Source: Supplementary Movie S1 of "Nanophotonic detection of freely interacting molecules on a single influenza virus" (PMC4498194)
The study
The authors hold single particles in a near-field optical trap on a photonic crystal resonator inside a microfluidic channel. They track each particle's Brownian fluctuations to study antibody interactions in free solution, without labelling or surface-immobilising the partners.

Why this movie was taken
It illustrates the bead version of the assay; no cells or viruses are filmed. The title card names an anti-mouse IgG coated fluorescent polymer particle and mouse IgG. The beads are polystyrene with a FITC-compatible dye in the core (mean diameter 277 nm), coated with goat anti-mouse IgG; the mouse IgG added in solution is unlabelled and not visible. Bead fluorescence is imaged with a 40x objective and a CCD camera and shown in greyscale, so a bright spot is bead signal. Single panel, with text cards and captions marking steps, including when the laser is turned off. In the assay, antibody is left with the trapped bead for about 30 min without flow. Frame interval, playback speed and scale bar are not given.

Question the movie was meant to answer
How does a trapped coated bead move, and does its motion differ before and after exposure to mouse IgG?

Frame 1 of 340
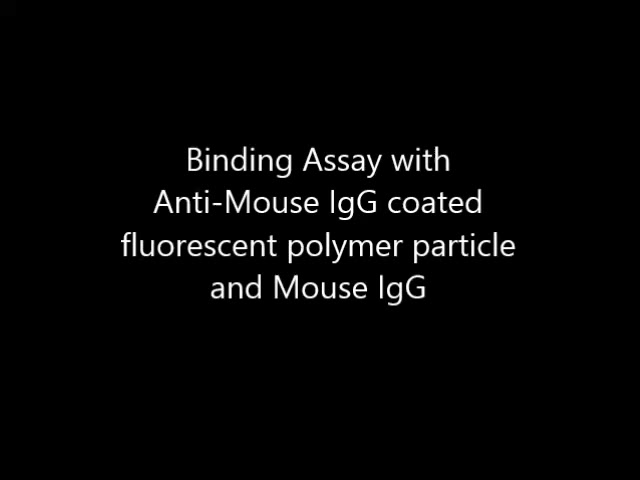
The system is two kinds of antibody meeting in free solution: many copies of goat anti-mouse IgG coat a polystyrene bead about 277 nm across, and mouse IgG, here acting as the antigen, will be supplied in the surrounding fluid. The coat antibodies recognise epitopes on mouse IgG, and each captured molecule, about 150 kDa and roughly 10 nm long, should thicken the protein shell. The near-field of the photonic crystal resonator draws the bead toward its intensity maximum because polystyrene has a higher refractive index than water, while collisions with water molecules keep jostling it. Its spread of positions therefore reflects thermal energy set against trap stiffness.

Bound IgG should add polarizable material, which tightens confinement, and also enlarge the bead hydrodynamically, which raises drag. The experiment asks whether such a change shows in the motion before and after exposure. The dye sits in the bead core and mouse IgG is unlabelled, so fluorescence reports where the bead is, not how much antibody it has bound.

At this point only the title card naming the two partners is shown. No bead is visible yet, so trapping, binding and baseline motion cannot be judged.

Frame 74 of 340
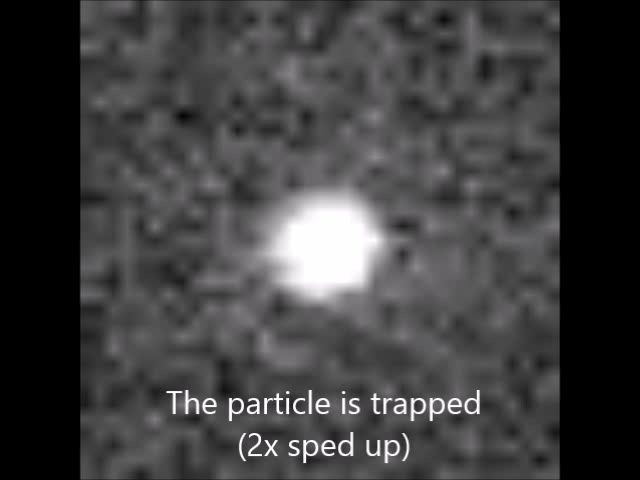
One antibody-coated bead is now held at the resonator, according to the caption, and its dye core shines as a single spot on an otherwise empty background. Optical force probably balances thermal kicks from the water here, so the bead stays near the field maximum without being tethered. Its coat antibodies would then remain exposed to fluid, where mouse IgG can reach them by diffusion. The caption does not mention IgG, so this is probably the baseline with those binding sites still empty.

The spot's width reflects optical blur and saturation, not the 277 nm bead or its protein shell, and two touching beads could look much the same. The capture itself is not shown, and one position cannot reveal trap stiffness. Playback is doubled, so later jitter will look faster than it was.

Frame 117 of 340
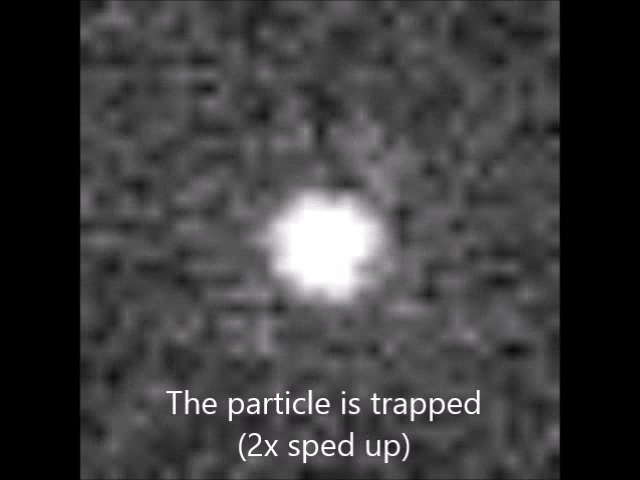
The bead remains confined at the resonator: its core fluorescence returns to nearly the same place throughout, with no drift or escape. A free sphere of this size in water should diffuse at roughly 1.7 µm²/s, wandering a couple of micrometres within a second, though somewhat less beside a wall. Staying put therefore supports a restoring force, probably the optical gradient pulling the bead back after each thermal displacement. A bead stuck to the surface would also stay put, so the untethered state assumed earlier still needs testing; release when the laser is turned off would separate the two.

The bead probably still jitters a little. Its centre spreads with a standard deviation of about 1.8% of the spot's width along one axis and 1.2% along the other, against about 0.9% expected from background noise alone. Thermal motion in an uneven trap would do this, but stage vibration or noise within the bright spot may contribute, and camera exposure may average out faster jitter. Without a scale, the spread gives no absolute trap stiffness. Nothing indicates IgG binding, and the caption is unchanged, so this still reads as the probable baseline.

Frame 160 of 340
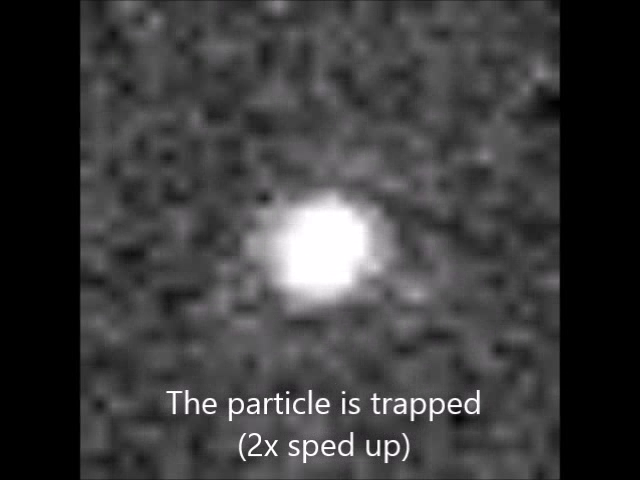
The bead shows no visible change in behaviour: it stays confined at the resonator, and its core fluorescence neither drifts nor steps to a new site. The longer hold argues further against free diffusion, but still does not separate an optical trap from surface sticking.

If the trap is holding it, viscous drag and the restoring force probably return the bead toward the field maximum within milliseconds of each thermal kick. Widely spaced images would then sample nearly independent positions around one equilibrium, and many would be needed to recover trap stiffness.

The bright core looks slightly smaller late in the interval, with a fainter rim now, but this is within the flicker between images. The rim cannot be captured mouse IgG, which is unlabelled and would form a layer too thin to resolve. The caption still names no IgG step, so this remains the probable baseline.

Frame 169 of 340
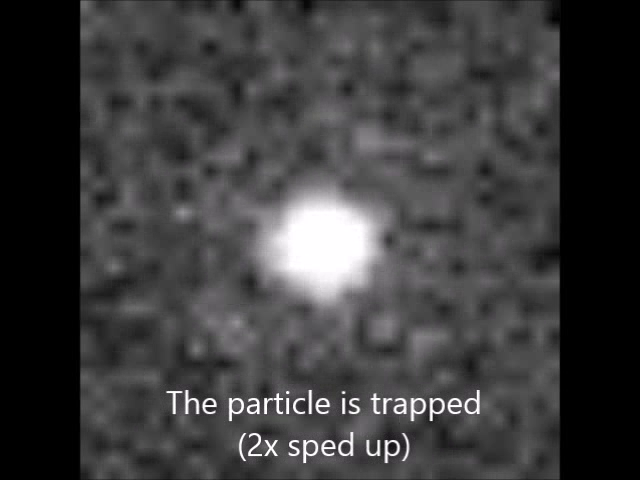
The bead stays confined at the resonator with no visible change in behaviour: its core fluorescence keeps the same centre, and the outline varies from image to image without a trend. The smaller core noted last time does not continue as shrinkage, which supports reading it as flicker.

The spot also shows no lasting blur or dimming, so the bead has probably not moved far from the chip surface either. That fits a near-field trap, whose pull typically fades within a few hundred nanometres of the surface, but a stuck bead would look the same. Saturation could hide modest dye bleaching or small vertical excursions.

Nothing here reports antibody binding, and the caption still names no IgG step, so this remains the probable baseline against which any later tightening of motion would have to be judged.

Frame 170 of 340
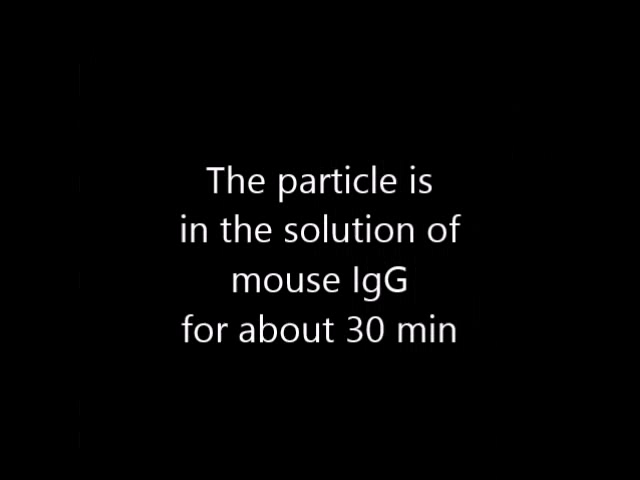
The trapped bead's coat antibodies now meet their antigen: the card states that the particle sits in mouse IgG solution for about 30 min. Goat anti-mouse IgG is probably capturing mouse IgG as it diffuses in, building a second protein layer until free sites become scarce or crowded.

IgG diffuses at roughly 40 µm²/s, so even 1 nM would bring about 40 molecules per second to a bead this size. Supply alone should therefore not limit binding over half an hour, though the actual concentration is not given here. Antibody-antigen pairs often dissociate slowly, which would let captured IgG accumulate.

The incubation itself is not shown, so the bead's disappearance behind the card is not release, and neither binding nor continuous trapping can be confirmed. The card's placement supports reading the earlier sequence as the pre-IgG baseline.

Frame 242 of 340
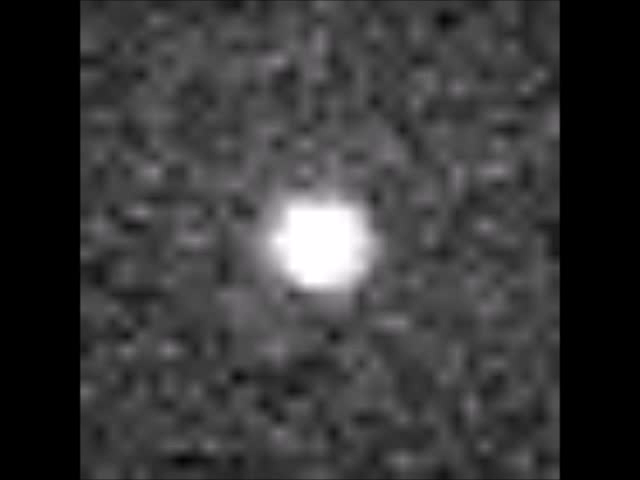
The bead is back in view at the resonator after the card announcing the IgG step, so its coat has probably captured mouse IgG by now. Its core fluorescence is again a single compact spot, consistent with one bead held near the field maximum, although the gap hides whether this bead stayed trapped throughout.

Even a crowded layer of perhaps 1,000 to 2,000 IgG molecules would add only a few percent to the bead's polarizable material, by my estimate, and under 10% to its diameter. Any tightening of motion should therefore be subtle, needing many positions from before and after to detect. One spot cannot show it, nor exclude surface sticking.

The spot gives no sign of clumping, but blur and saturation could hide a second bead. The grainy surroundings are camera noise under contrast stretching, not free IgG, which is unlabelled.

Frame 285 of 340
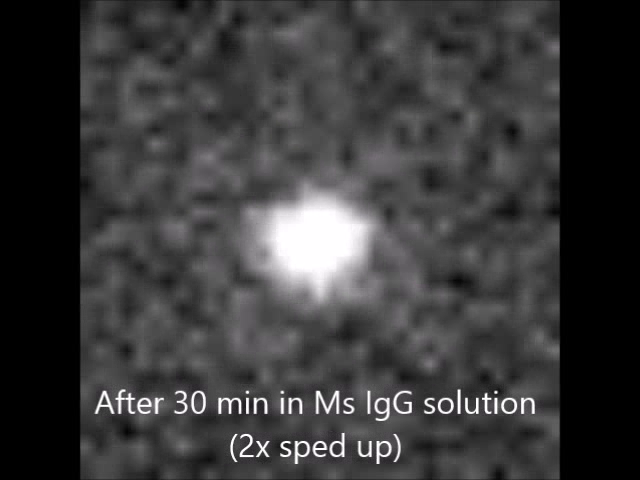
The caption now confirms that this bead has spent 30 minutes in mouse IgG, so its coat antibodies have probably captured antigen, and it remains confined at the resonator. Its core fluorescence keeps returning to nearly the same centre; the changing outline and faint one-sided rim come and go without a trend, so they show neither a growing IgG layer nor clumping. That centre lies about 0.07 spot widths from the baseline site, several times the jitter, which is probably stage or camera drift, or re-seating of the bead, during the unseen half hour.

In a trap, bound IgG would narrow the bead's spread of positions only by raising stiffness; added drag would slow each return without changing that spread. A few percent more polarizable material would narrow it by only about half that percentage, if stiffness rises in proportion. The measured spread is about 2.0% and 1.0% of the spot's width along the two axes, against 1.8% and 1.4% at baseline, and the combined spread is the same to within about 20%. So few positions cannot reveal the expected change.

The saturated core covers about 12% less area than before, with background noise essentially unchanged. That suggests a slightly dimmer bead, perhaps from bleaching or a small focus change. Neither binding nor surface sticking is settled here.

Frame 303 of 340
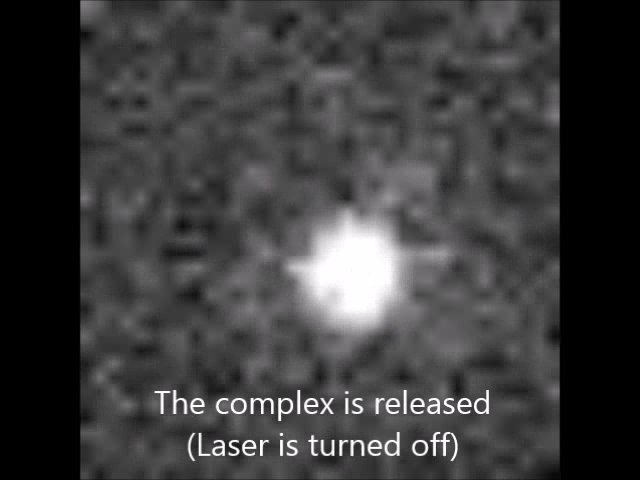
The bead has begun to leave the resonator now that the laser is off, so it was most likely held by optical force and not stuck to the chip. Its core fluorescence kept the same centre through the last trapped images and the first two with the release caption, then moved in three steps of roughly 0.15 to 0.2 spot widths, ending nearly half a width from the trapping site. Each step is several times the trapped jitter. This largely answers the surface-sticking doubt in the earlier notes, although brief contacts during trapping remain possible.

Without the gradient force, thermal kicks are no longer reversed and displacements accumulate. Three steps cannot separate diffusion from residual flow or stage movement, and there is no fixed landmark. The release caption no longer says the playback is doubled, so these images are probably closer together in real time than the trapped ones, which makes the contrast in motion stronger. The spot remains bright and compact, so the bead is probably still near the focal plane.

Losing the light should not break antibody-antigen bonds, so any captured mouse IgG probably leaves with the bead. "Complex" is the authors' label; the release itself does not demonstrate binding.

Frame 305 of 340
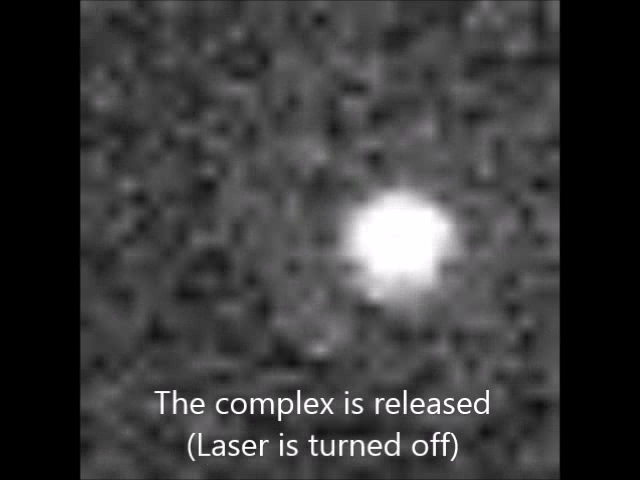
The freed bead keeps moving away from the resonator site and is not pulled back, as expected once the optical gradient no longer opposes thermal kicks. Its core fluorescence takes two further steps, the second larger, adding up to a little over half the spot's width, far more than the jitter seen while it was trapped. This strengthens the earlier conclusion that the bead was not permanently stuck to the chip.

Both steps run in roughly the same direction. Diffusion can do this by chance, so a weak residual flow or stage drift is possible; reversals in later steps would favour diffusion. The spot stays bright and compact, so the bead has probably not risen far out of focus.

Captured mouse IgG would probably slow this free diffusion by less than 10%, in line with the small diameter increase estimated earlier. A few steps, without a scale or frame interval, cannot reveal that.

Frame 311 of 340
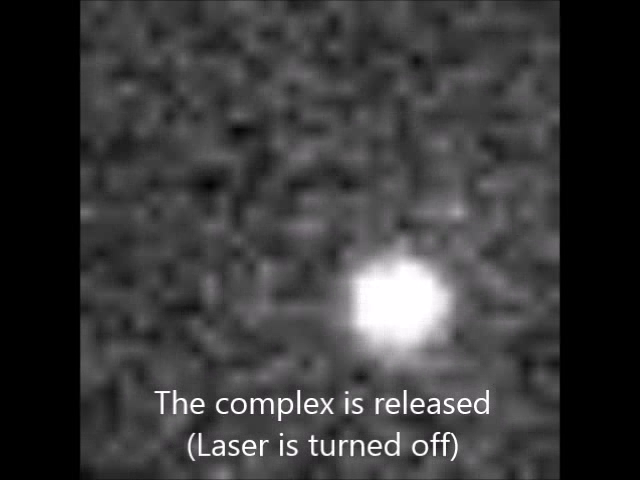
The freed bead is now wandering by Brownian motion, and water collisions probably drive most of its travel. Its core fluorescence moved on, doubled back by almost half the spot's width, reversed again, nearly paused, and then took two steps in yet another direction. These reversals are what the last note said would favour diffusion, so steady flow or stage drift cannot be the main cause, although a weak drift could still be mixed in.

The bead ended only about 0.6 spot widths from where it began this interval, after a path roughly three times longer. That is typical of a random walk, in which displacements partly cancel. The near-pause is equally ordinary for random steps and need not mean surface contact.

The spot stays compact, so the bead probably remains close to the focal plane. Any captured mouse IgG would ride along, but this short walk has no matching pre-IgG release to compare with, so it cannot test binding.

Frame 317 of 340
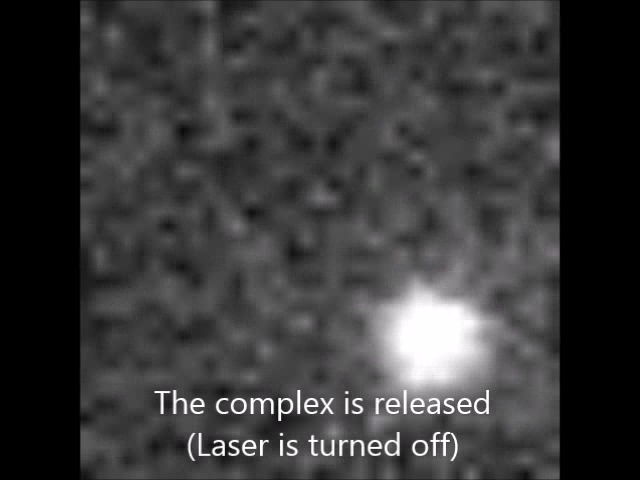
The freed bead continues its random walk, driven by thermal collisions with water and no longer drawn back to a preferred position. Its core fluorescence reverses direction several times, in steps of about 0.2 to 0.45 spot widths, and ends less than half a width from where this interval began after a path nearly four times longer. The last three steps all carry it toward the same side, so weak drift may contribute, but so short a run is also common by chance.

The core dims slightly at one point and recovers in the next image. That could be a brief excursion from the focal plane or merely flicker; lasting departure from the surface is not apparent.

Six steps would fix a diffusion coefficient only to about 40%, even with ideal tracking. The expected slowing of under 10% from captured mouse IgG would be hidden, so this motion supports release, not binding.

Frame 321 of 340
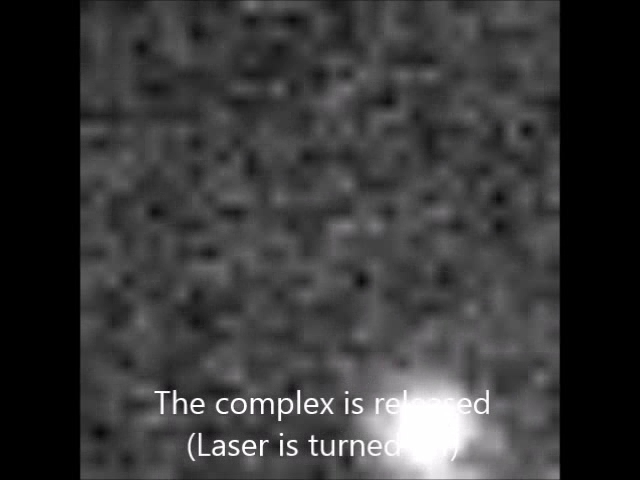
The freed bead travels farther from its trapping site, as expected for diffusion with no restoring force, and is now about two spot widths away, close enough to the edge of the view that its rim is cut off. After one sideways reversal, its core fluorescence makes steps of about 0.2, 0.3 and 0.3 spot widths and then one of about 0.6, the longest so far. The net shift is about 0.9 widths along a path only 1.5 times longer, so this stretch is straighter than the earlier doubling back. Chance could produce that in four steps, though a weak flow or stage drift may add to it.

A faint skirt surrounds the saturated core in the last image. The bead may be lifting slightly off the chip, where drag from the wall falls and sideways diffusion speeds up, but one altered spot, partly under the caption and clipped, could be flicker.

Wandering should not strip captured mouse IgG: in atomic force measurements on another antibody, bond breaks were assigned to drops of about 50 pN (PMC11048431), far above gentle fluid shear. Binding remains untested here.

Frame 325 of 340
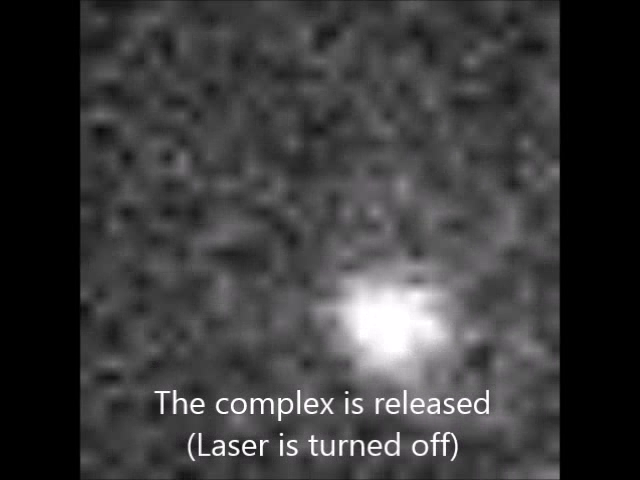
The freed bead turns back toward the region it left, as a random walker can once no force sets its direction. After almost pausing, its core fluorescence moves about 0.2 spot widths sideways and then takes two long steps of roughly 0.55 to 0.65 widths, which undo much of the preceding straight run. That reversal weakens the last note's suggestion of steady flow or stage drift. With the laser off, the return is probably chance and not recapture.

The near-pause is probably ordinary too: thermal steps vary widely in length, and one this short is expected among a couple of dozen. A brief touch on the chip is possible but not needed.

The spot becomes more diffuse and ragged during the long steps, so the bead may be rising from the surface, where weaker wall drag would permit larger steps. Camera noise, caption overlap and, in the first two images, clipping at the edge of the view make this tentative. The ragged edge is not captured IgG, which is unlabelled.

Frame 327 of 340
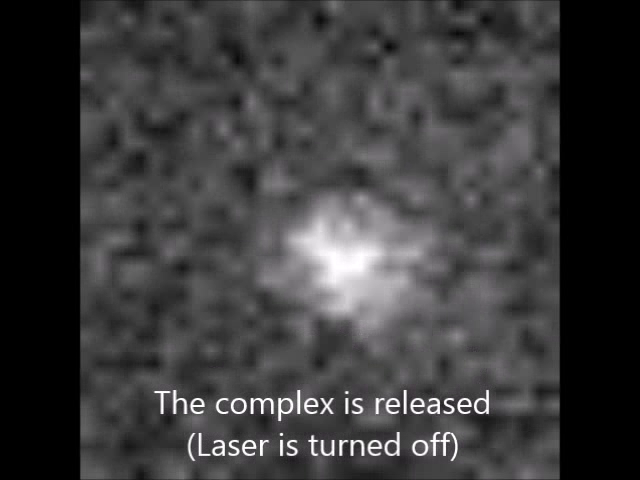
The freed bead is probably now diffusing away from the focal plane as well as along the chip, since nothing pulls it back toward the surface. After a sideways step of about 0.25 spot widths, with its core fluorescence already less saturated than in the trap, it makes a jump of roughly 0.65 widths and arrives much dimmer, with a small core inside a broad, ragged halo. The fading therefore continues from the last note and deepens here, as a gradual loss of focus would do.

Motion during the exposure could smear the spot too, but the halo extends on several sides. Bleaching should not act so abruptly, and losing unlabelled IgG would not dim the core dye. Whether this is a lasting departure from the focal plane depends on the dimming persisting.

The jump carries the bead back to within about 0.4 spot widths of where it was trapped. With the laser off, no trap should be there to catch it. A bead some hundreds of nanometres up would probably lie beyond the near field's reach in any case. Binding remains untested.

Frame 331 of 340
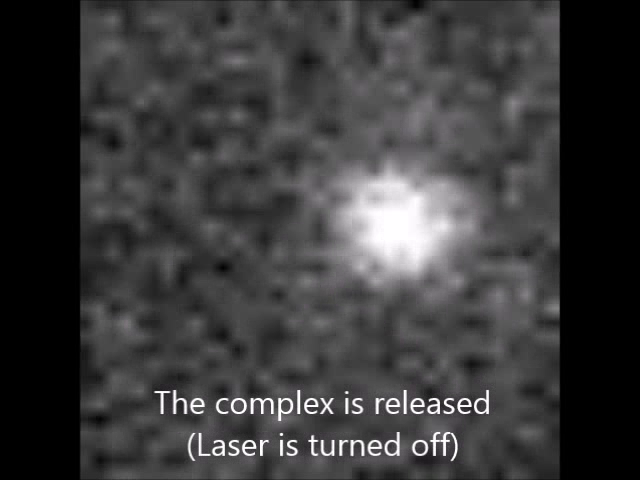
The freed bead stays partly out of focus, probably because it is diffusing vertically near the focal plane as well as sideways. Its core fluorescence recovers only in part from the last note's dimming, fades further into a ragged, diffuse spot for two images, then brightens again, though the saturated core is still only about half its trapped area, inside a broad halo. The total recorded light returns to about the trapped level, which rules out bleaching as the main cause. With the laser off, the partial return is probably chance; the wall blocks downward motion but does not pull the bead back.

Sideways, the bead moves about 0.25 spot widths, reverses by 0.4, then turns back over two steps of roughly 0.35 and 0.4, ending about 0.6 widths away. The first steps pass near the old trapping site without any capture, as expected with no optical pull. A random walk should produce vertical steps of similar size, perhaps enough to alter focus, though smear or noise may contribute. The steps are no longer when the spot is dim, which weakens the idea that reduced wall drag lengthened earlier ones. Binding remains untested.

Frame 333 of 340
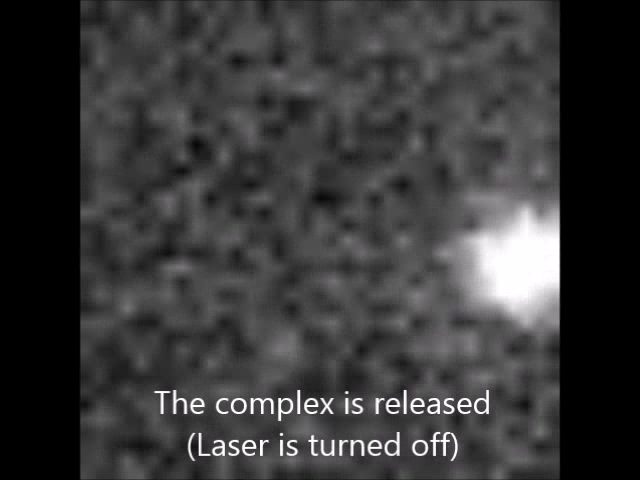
The freed bead diffuses farther from the resonator, and its core fluorescence is now cut by a second edge of the imaged area. It moves about 0.35 spot widths, then roughly a full width in a broadly similar direction, the longest single step since release. With no optical pull, thermal displacements can add up like this, but a step more than twice the usual length is uncommon for pure diffusion, so brief flow, stage movement or an uneven time interval may have contributed. The clipped spot also makes its centre uncertain.

The core fades and turns ragged, then becomes bright and saturated as the bead makes the long step. The bead has probably come back into focus after spending several images partly out of it, and the full recovery again rules out bleaching. If dimness means height, the bead ended this step nearer focus, so weaker wall drag is not a clear explanation for its length. Captured mouse IgG would slow the bead only slightly, so binding remains untested.

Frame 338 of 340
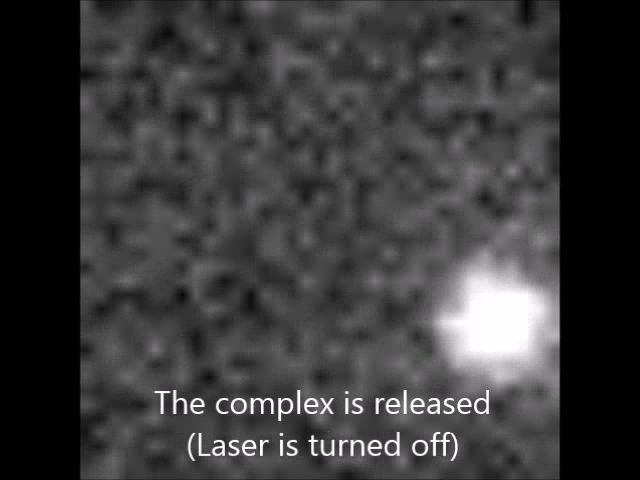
The freed bead wanders back into full view, so the long step in the last note did not begin a steady drift; sustained flow or stage movement is now a weaker explanation, although a single jolt remains possible. Its core fluorescence zigzags in five steps of roughly 0.2 to 0.45 spot widths, doubling back on most of them. It ends about 0.6 widths from where it began after a path some three times longer, much like the earlier random walk. Clipping at the edge makes some centres uncertain and could exaggerate the reversals, but the steps still far exceed the trapped jitter.

The core turns mottled once, then recovers full brightness, probably from another brief loss of focus. The bead therefore remains near the focal plane, whose height above the chip is not given.

The movie clearly contrasts confinement with release. It does not show that captured mouse IgG tightened the trapped motion: the combined spread of positions is the same before and after exposure within sampling error, and many more positions would be needed to detect the small change expected.

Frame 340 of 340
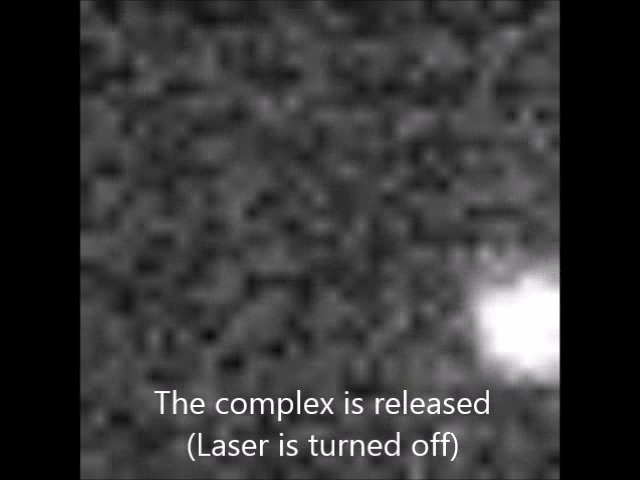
The freed bead is still diffusing when the movie ends, with no optical pull drawing it back toward the resonator. Its core fluorescence makes two modest steps, of roughly 0.1 and then 0.2 spot widths, both toward the nearby edge of the view, which clips it again. Two small steps on the same side are ordinary for a random walk and do not revive the case for steady flow. The bead ends about two spot widths from where it was trapped, roughly a hundred times the jitter it showed there.

The core stays bright and saturated, so the bead is probably near the focal plane.

Captured mouse IgG probably remains on the coat, since nothing here should break antibody bonds. The movie supports reversible optical confinement of a bead that was not permanently stuck. Whether IgG changed its motion remains open: there is no matching pre-IgG release, and the expected tightening in the trap is smaller than the sampling error of the positions shown.

